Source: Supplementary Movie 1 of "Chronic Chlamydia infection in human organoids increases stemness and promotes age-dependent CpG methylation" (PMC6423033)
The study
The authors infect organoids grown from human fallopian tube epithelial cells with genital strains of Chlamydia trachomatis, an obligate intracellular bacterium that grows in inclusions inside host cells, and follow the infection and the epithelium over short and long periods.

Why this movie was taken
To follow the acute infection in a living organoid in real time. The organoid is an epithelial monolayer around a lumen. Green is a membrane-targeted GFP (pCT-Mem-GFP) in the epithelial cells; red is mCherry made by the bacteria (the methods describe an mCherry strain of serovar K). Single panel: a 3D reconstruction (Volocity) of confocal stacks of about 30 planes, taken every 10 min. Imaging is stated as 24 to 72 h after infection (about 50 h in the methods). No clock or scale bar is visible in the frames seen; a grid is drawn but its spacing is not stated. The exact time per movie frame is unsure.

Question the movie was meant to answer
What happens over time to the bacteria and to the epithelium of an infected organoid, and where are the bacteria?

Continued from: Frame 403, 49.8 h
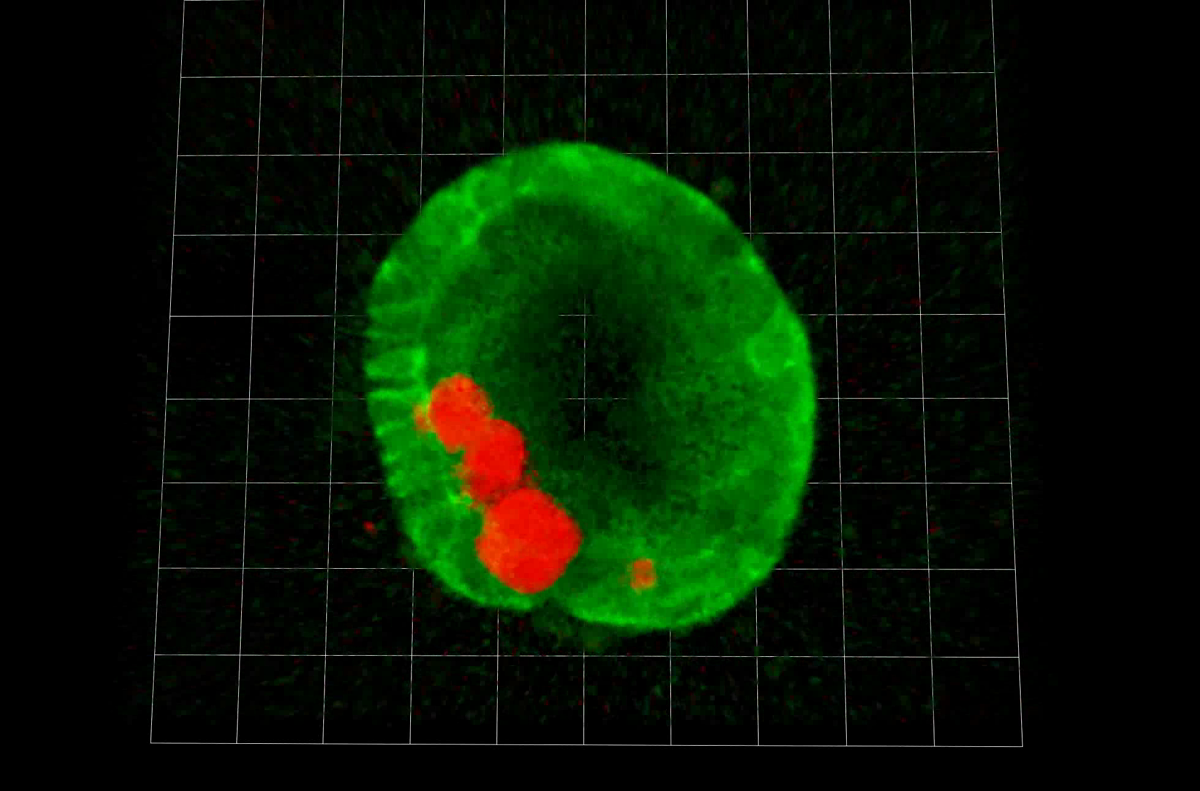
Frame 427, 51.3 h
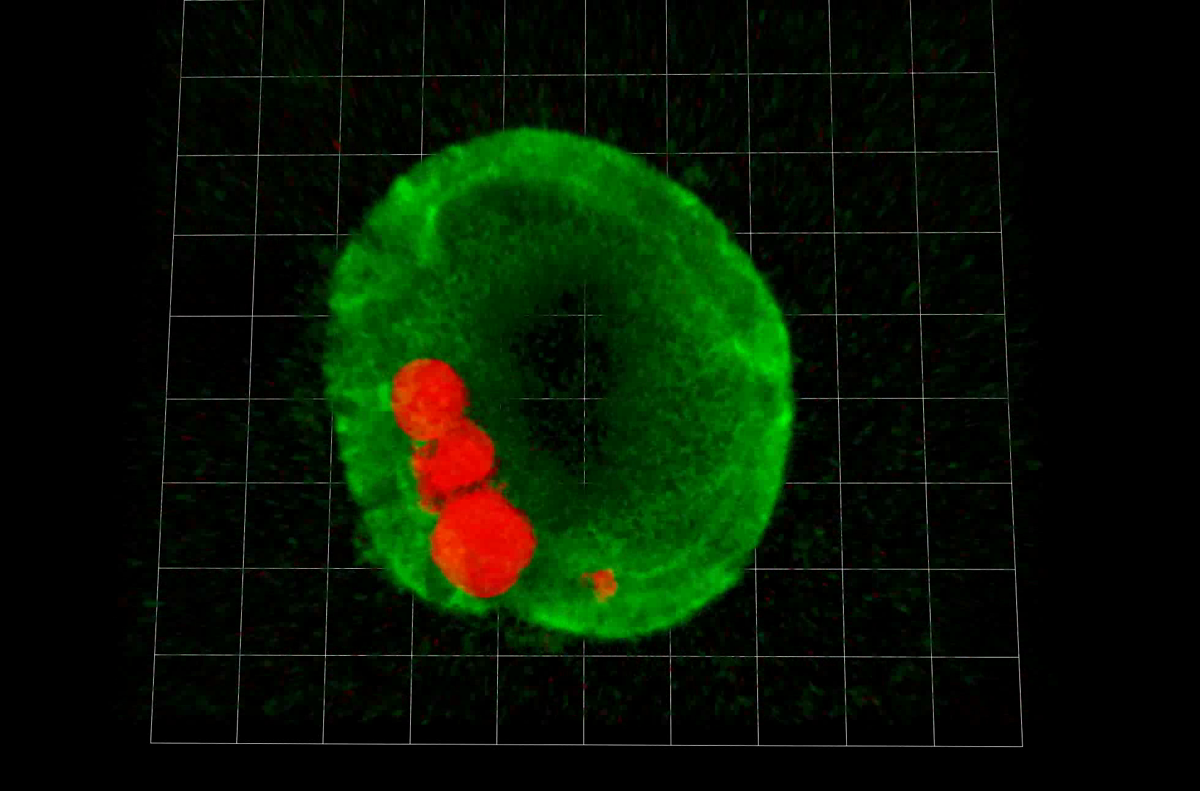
The infection appears to be entering a plateau, with the inclusions full but still held in place. The largest inclusion keeps its width, continuing its slowdown, which could mean that many reticulate bodies have stopped dividing and are converting to elementary bodies, although mCherry alone cannot show that switch; in HeLa cells dividing bacteria become proportionally fewer late in infection (PMC5752669). The flank body rounds up and widens by only about a tenth, mostly before 50.6 h, as its basal remnant disappears. It keeps much the same distance from the basal surface after that and does not detach, so this interval gives no further support for extrusion.

The mottled cluster persists beside the second inclusion and shows no completed fusion. Grainy mCherry flickers on the luminal side between the two larger inclusions, without a spreading plume that would show lysis.

The organoid widens by about 4% with its wall continuous, suggesting slow fluid gain behind a working barrier. Lateral membranes blur as the organoid drifts and probably tilts, so that blurring is not evidence of junction loss.

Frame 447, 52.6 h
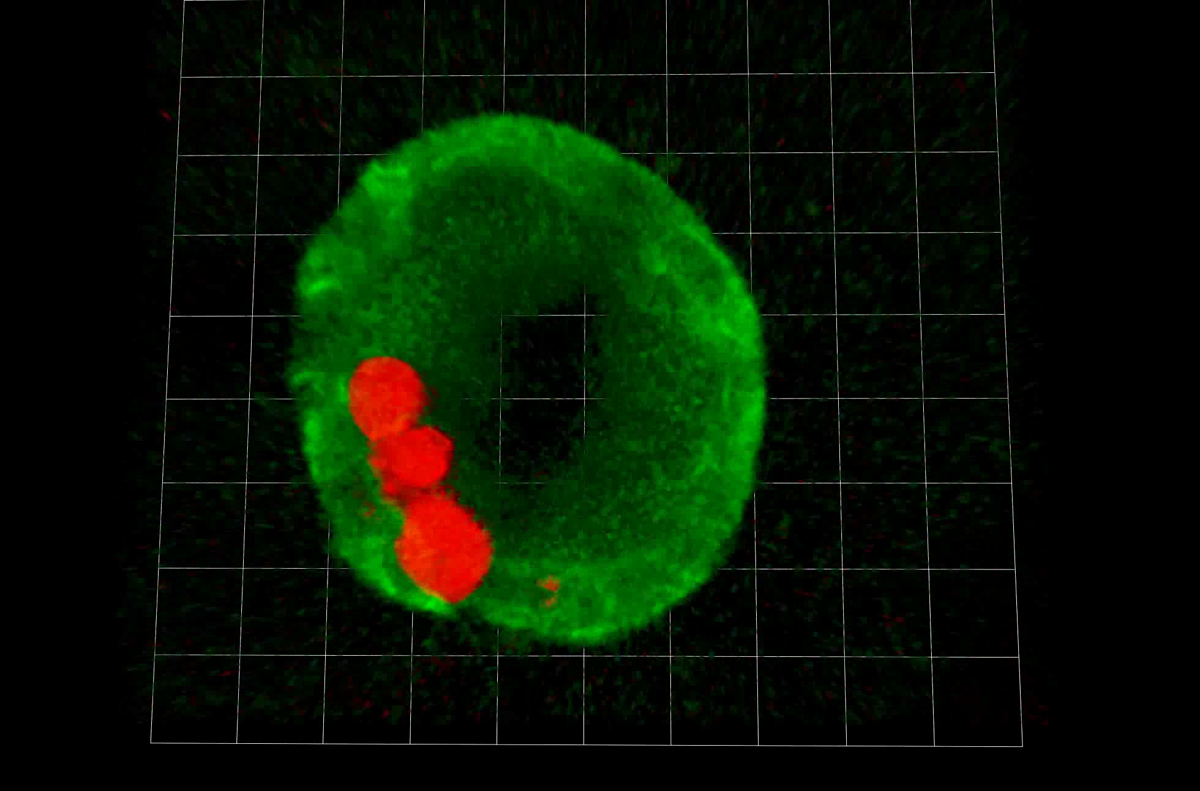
The infected cells hold their bacterial load, extending the plateau. The largest inclusion does not grow: it narrows slightly at first, then stays steady and slightly pear-shaped, perhaps squeezed by neighbouring cells and inclusions. The flank body also keeps its size. This fits slower division, probably with conversion to elementary bodies, though nutrient limitation could do the same.

The second inclusion looks more compact, while mottled mCherry still lies against it, so fusion remains unproven. Faint specks appear basal to that mottled material around 52.0 h and persist. They could be a minor inclusion or material shed from the mottled one, but they stay within the wall and do not spread as lysis would.

The small basal cluster shrinks into two specks. Because the organoid shifts and its luminal border blurs at about the same time, tilting could explain this as well as bacterial loss.

The outline enlarges only by a few percent. The rim's notch beside the largest inclusion persists without visible escape, so the barrier probably still holds.

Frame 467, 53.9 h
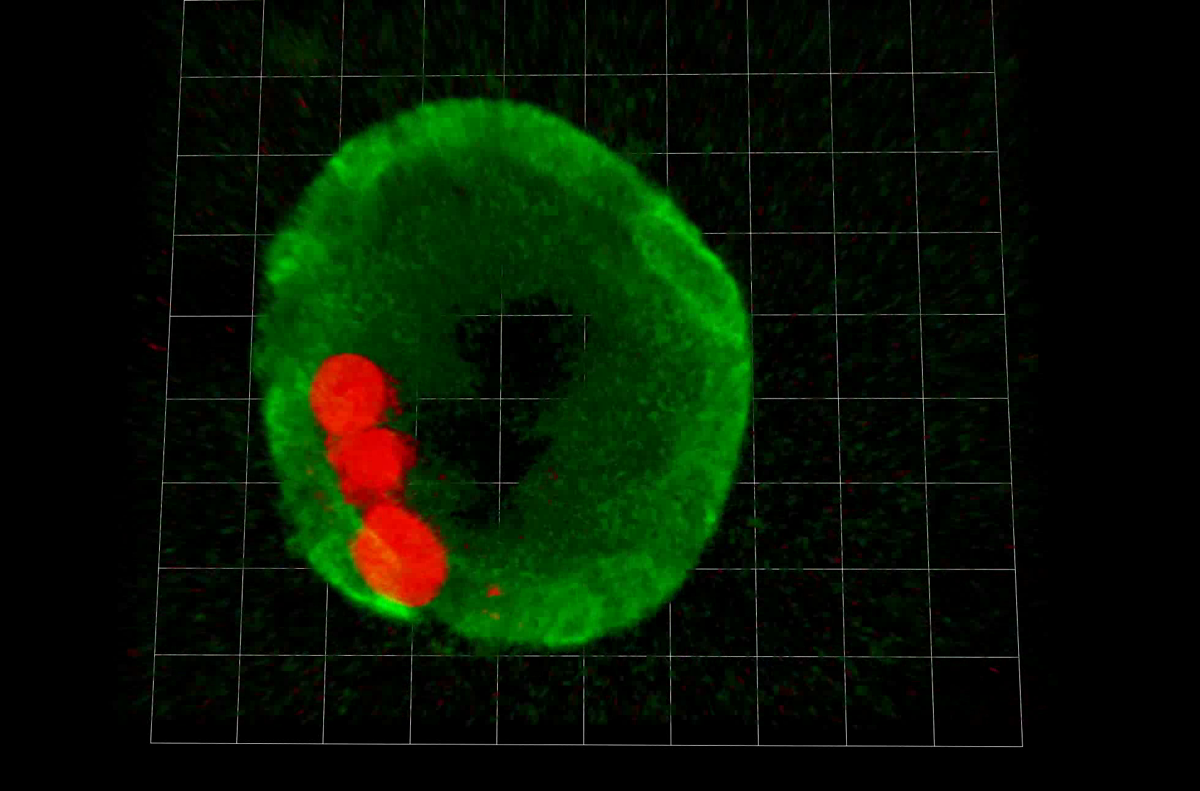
The infected cells still hold full inclusions, and the plateau continues while the organoid keeps swelling slowly. The outline widens by about 5% with the wall continuous, so net fluid gain behind a working barrier remains likely. The largest inclusion and the flank body barely change width, although the former relaxes from pear-shaped to oval.

From about 53.3 h a membrane-GFP line becomes clear across the largest inclusion, with most of the mCherry on its luminal side. If this is the apical border, the swollen host may be bulging into the lumen, as the flank body seemed to. It could equally be a neighbour's membrane overlapping in projection as the organoid drifts and tilts.

Grainy mCherry fringes the luminal side of the flank body and second inclusion by 53.7-53.9 h. Slight leakage is possible, but the inclusions keep their size and the few luminal specks resemble background, so release is not shown. The specks basal to the mottled material brighten until about 53.3 h, then fade, arguing against a steadily growing inclusion there.

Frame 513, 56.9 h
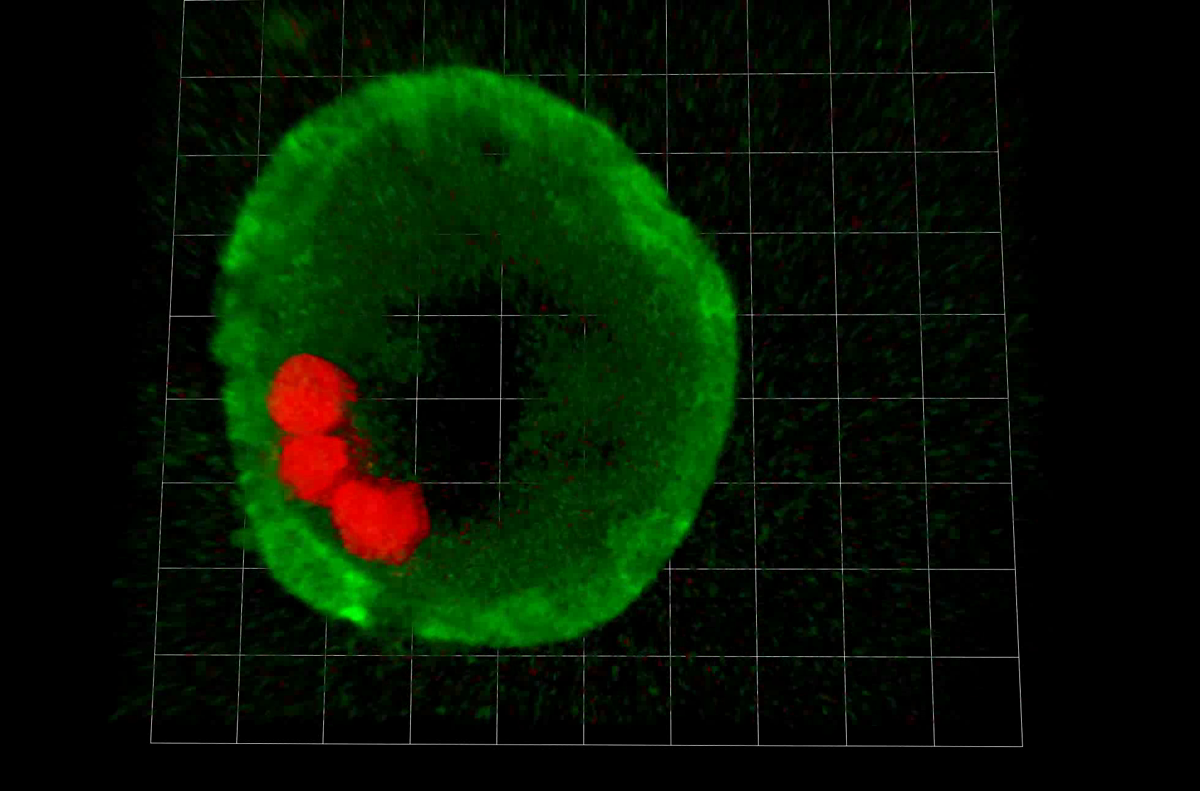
The epithelium now appears to be expelling its most heavily infected cell, or that cell's inclusion, into the lumen, and it does so abruptly. The largest inclusion stays against the basal rim until 56.3 h, crossed by the membrane-GFP line. In the next image, at about 56.5 h, it has jumped toward the lumen, is briefly broader with a blurred luminal edge, and has lost that line. By 56.6 h its centre has moved by about half its width in all, and it is about a tenth narrower and angular, with a GFP-rich stretch of wall beneath it and a small mCherry tuft left beside the wall. The other two large inclusions shift slightly basally, if at all, which makes organoid tilt a weaker explanation. Apical extrusion, with neighbours closing in underneath, fits best; virus-infected cells leave human colon organoids this way (PMC10066035). The bacteria stay packed, so this is not open lysis, but the body is not yet visibly free.

The mottled cluster frays basally from about 54.7 h, and that fringe disappears in the same step as the jump; breakdown, movement with the neighbouring host or loss from view are all possible. The organoid widens by about 6%, so the barrier probably holds despite the persistent faint notch. This strengthens the earlier reading of the GFP line as a host or neighbour border with the inclusion bulging past it.

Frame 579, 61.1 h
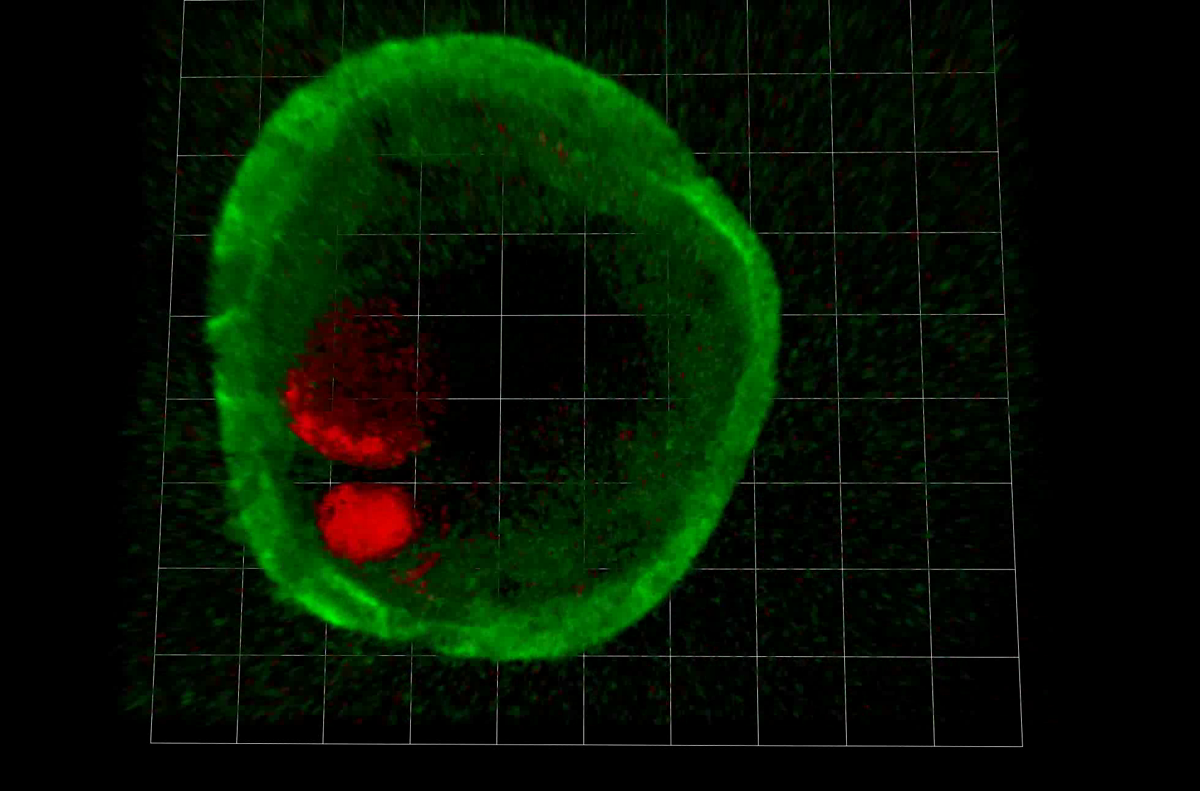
The infected bodies now break down one after another on the luminal side while the epithelium reseals beneath them. The second inclusion loosens abruptly at about 57.2 h, from packed mCherry to a dim, mottled body. The flank body stays dense until 58.1 h, grows a blurred halo at 58.3 h and is gone by 58.4 h, leaving the mottled body. At about 60.6 h a sphere half as wide again replaces that body between consecutive images, and by 61.1 h the sphere is wider still, dim inside, with bacteria concentrated in a crescent along one edge. The mottled body is the only candidate in view, but the sphere carries nearly twice its mCherry, so hidden material may also have entered the view. Sudden swelling and loss fit rupture of the inclusion membrane followed by lysis of the dying host; in HeLa cells inclusions rupture at scattered times and the host membrane fails 15-30 min later (PMC5353685). Movement out of the stack remains possible and no plume is seen.

The largest body stays packed near the wall. Curved mCherry strands lengthen beside it from 57.6 h and may be residue on a cell surface. Membrane GFP fills the faint notch below by about 58.3 h, supporting closure by neighbours after extrusion. The organoid widens by about 9%, so its barrier probably still holds fluid.

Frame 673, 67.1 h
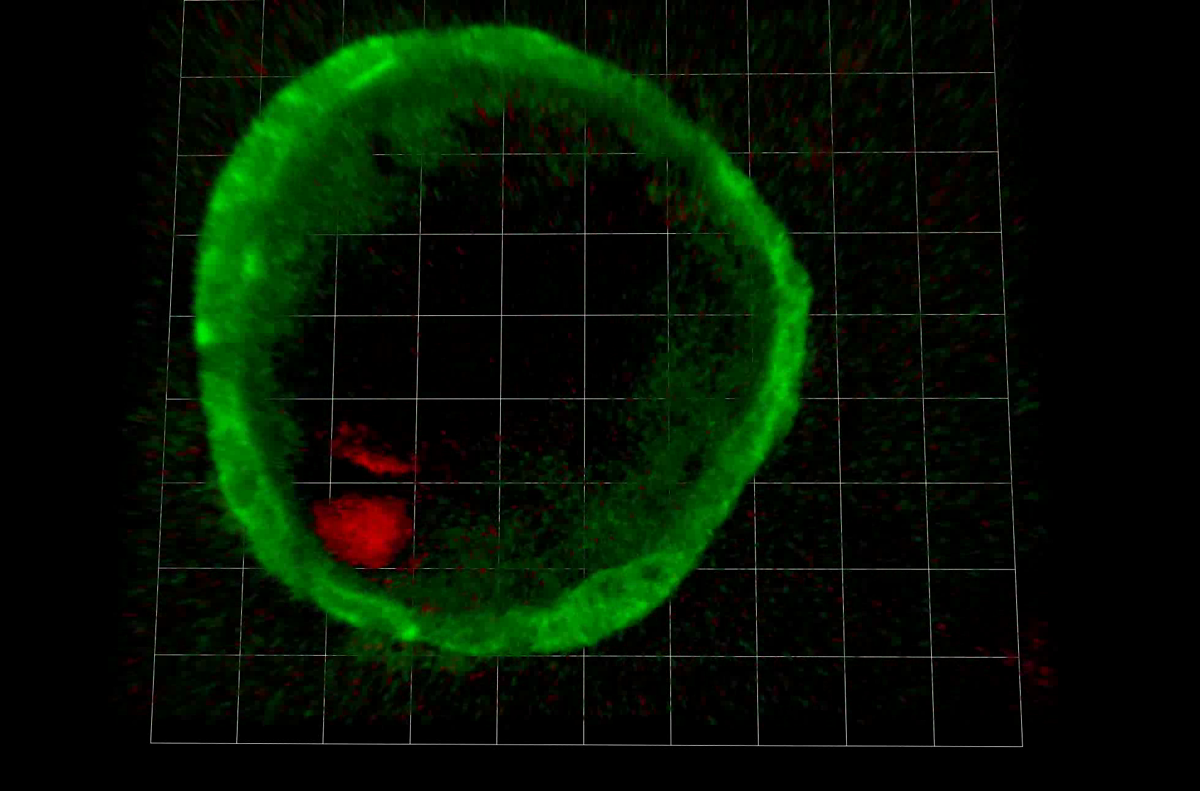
The dying host empties abruptly, and the epithelium remains closed around what is left. The faint sphere vanishes between consecutive images, at about 61.2 h, taking about a third of the mCherry around these bodies with it. At that moment the packed body beside it looks broader, with an extra lobe on its far side, as if spilled bacteria had been pressed against it. A thin mCherry band then becomes distinct by about 61.5 h, and it persists, smaller, to 67.1 h. So sudden a loss fits a burst into the lumen, with bacteria diluted below detection, but no plume is caught, so drift out of the stack remains possible.

The packed body regains its former outline by about 62 h, then dims and narrows by under a tenth, mainly between 63.1 and 64.1 h. Background specks do not dim with it, so protein loss from dead bacteria, bleaching or a shift in depth could explain this. It shows no regrowth, as expected of an expelled, spent host.

From about 64.6 h, mCherry strands and specks appear near the opposite luminal face; they could be released bacteria or debris, but they cannot be traced to the burst and no new inclusion forms there. The organoid rounds up and keeps widening, at less than half its earlier rate, with its wall continuous and thinner in places, suggesting that retained fluid still stretches the surviving cells.

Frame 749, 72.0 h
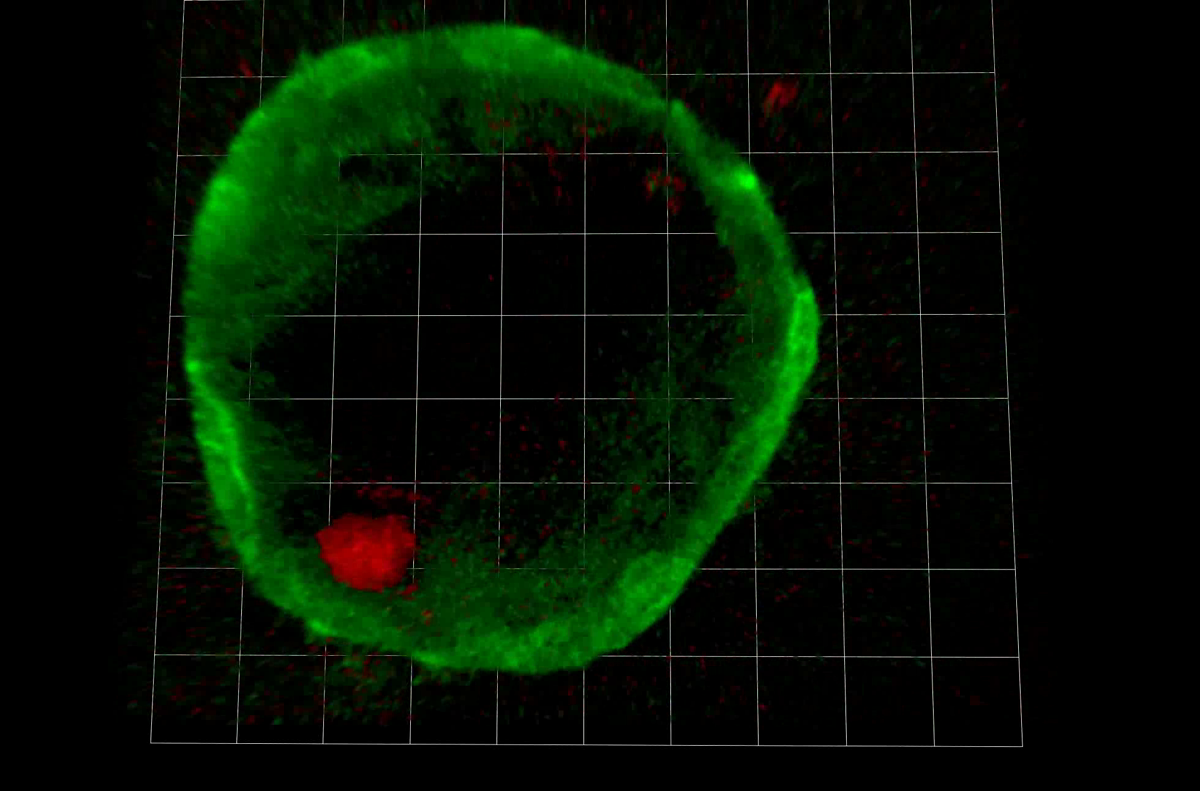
The epithelium ends the movie still closed, with the remaining bacteria on its luminal side, while the remains of the emptied host are still being lost. The thin mCherry band narrows gradually, then breaks into a faint row of specks by 72.0 h, as expected if leftover bacteria disperse or lose their mCherry, though movement out of the imaged stack would look similar.

The large body neither grows nor breaks up, so it is probably a spent, expelled host or an intact extruded inclusion. As the nearby wall moves outward, the body follows by a similar distance instead of drifting, so it may still stick to the luminal surface; free release is not shown.

The organoid widens by about 3%, and part of the opposite wall thins abruptly at about 69.2 h without opening, consistent with cells stretching around retained fluid, though loss of a cell there is also possible. Mixed mCherry and GFP specks persist on that luminal face without clear growth; debris is likelier than a proven new infection.

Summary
A sealed epithelium keeps its barrier while a few of its cells host *Chlamydia* and then probably lose their place in the wall. Times are approximate. At 24 h two small mCherry clusters sit in one stretch of wall. From about 37 to 50 h they and nearby clusters, probably inclusions, fill and enlarge out of step with one another, as expected if reticulate bodies are dividing inside them. Between about 50 and 54 h growth levels off, perhaps as bacteria convert to elementary bodies.

Bacterial bodies move lumenward in separate events: the second inclusion jumps at about 41.4 h, the flank cluster crosses the luminal border by 50 h, and the largest body jumps at 56.5 h with membrane GFP closing beneath it, suggesting apical extrusion. Between 57.2 and 61.2 h the other two bodies fail abruptly: one loosens, one grows a halo and vanishes, and a swollen sphere appears and disappears, probably by bursting into the lumen. The largest body stays packed beside the luminal face to 72 h. The organoid widens by about half overall, mostly after 47 h, while its wall thins but stays continuous, as expected if the lumen retains fluid.

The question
The movie answers this partly. It shows clearly that bacterial signal expands at a few sites in the wall (24.0, 40.8 and 49.8 h) while the epithelium remains continuous to 72.0 h. It supports a shift of infected material toward the lumen: the largest body lies near the basal outline at 56.3 h, but inside a GFP-rich stretch of wall at 56.6 h, and the remaining body lies on the luminal side at 72.0 h. It also supports bursting after that shift: the flank body is lost between 58.3 and 58.4 h and the sphere between 61.1 and 61.2 h. No basal release is seen. It does not settle whether whole cells or inclusions are expelled, whether all the lost mCherry was released rather than moved out of the stack, whether released bacteria are infectious, or whether they infect new cells.

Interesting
1. Swelling stops and slightly reverses from about 31 to 46 h, runs steadily at about 2% per hour from 47 to 61 h as inclusions mature and leave the wall, then slows to less than half that rate after the last burst. Infection could stimulate secretion, or dying cells could add osmolytes to the lumen. The change of pace is clear; the link is a guess. Compare uninfected organoids imaged alongside, and block chloride transport, for example through CFTR.

2. Large inclusions arise mainly in one stretch of wall. These cells could be a susceptible type, or inoculum could have entered locally. Confidence is low with one organoid. Stain early infections for secretory (PAX8) and ciliated (acetylated tubulin) markers, and map clustering across many organoids.

3. Bacterial bodies apparently meet different fates: one stays packed for about 15 h after its lumenward shift, while others loosen, swell and disappear within single imaging steps. This could reflect an intact extruded host or inclusion versus delayed lysis. Confidence is good in the difference, moderate in bursting, low in the mechanism. Image faster with a host cytosolic reporter and a death dye, label the inclusion membrane, block actomyosin, and test whether luminal fluid contains infectious bacteria.

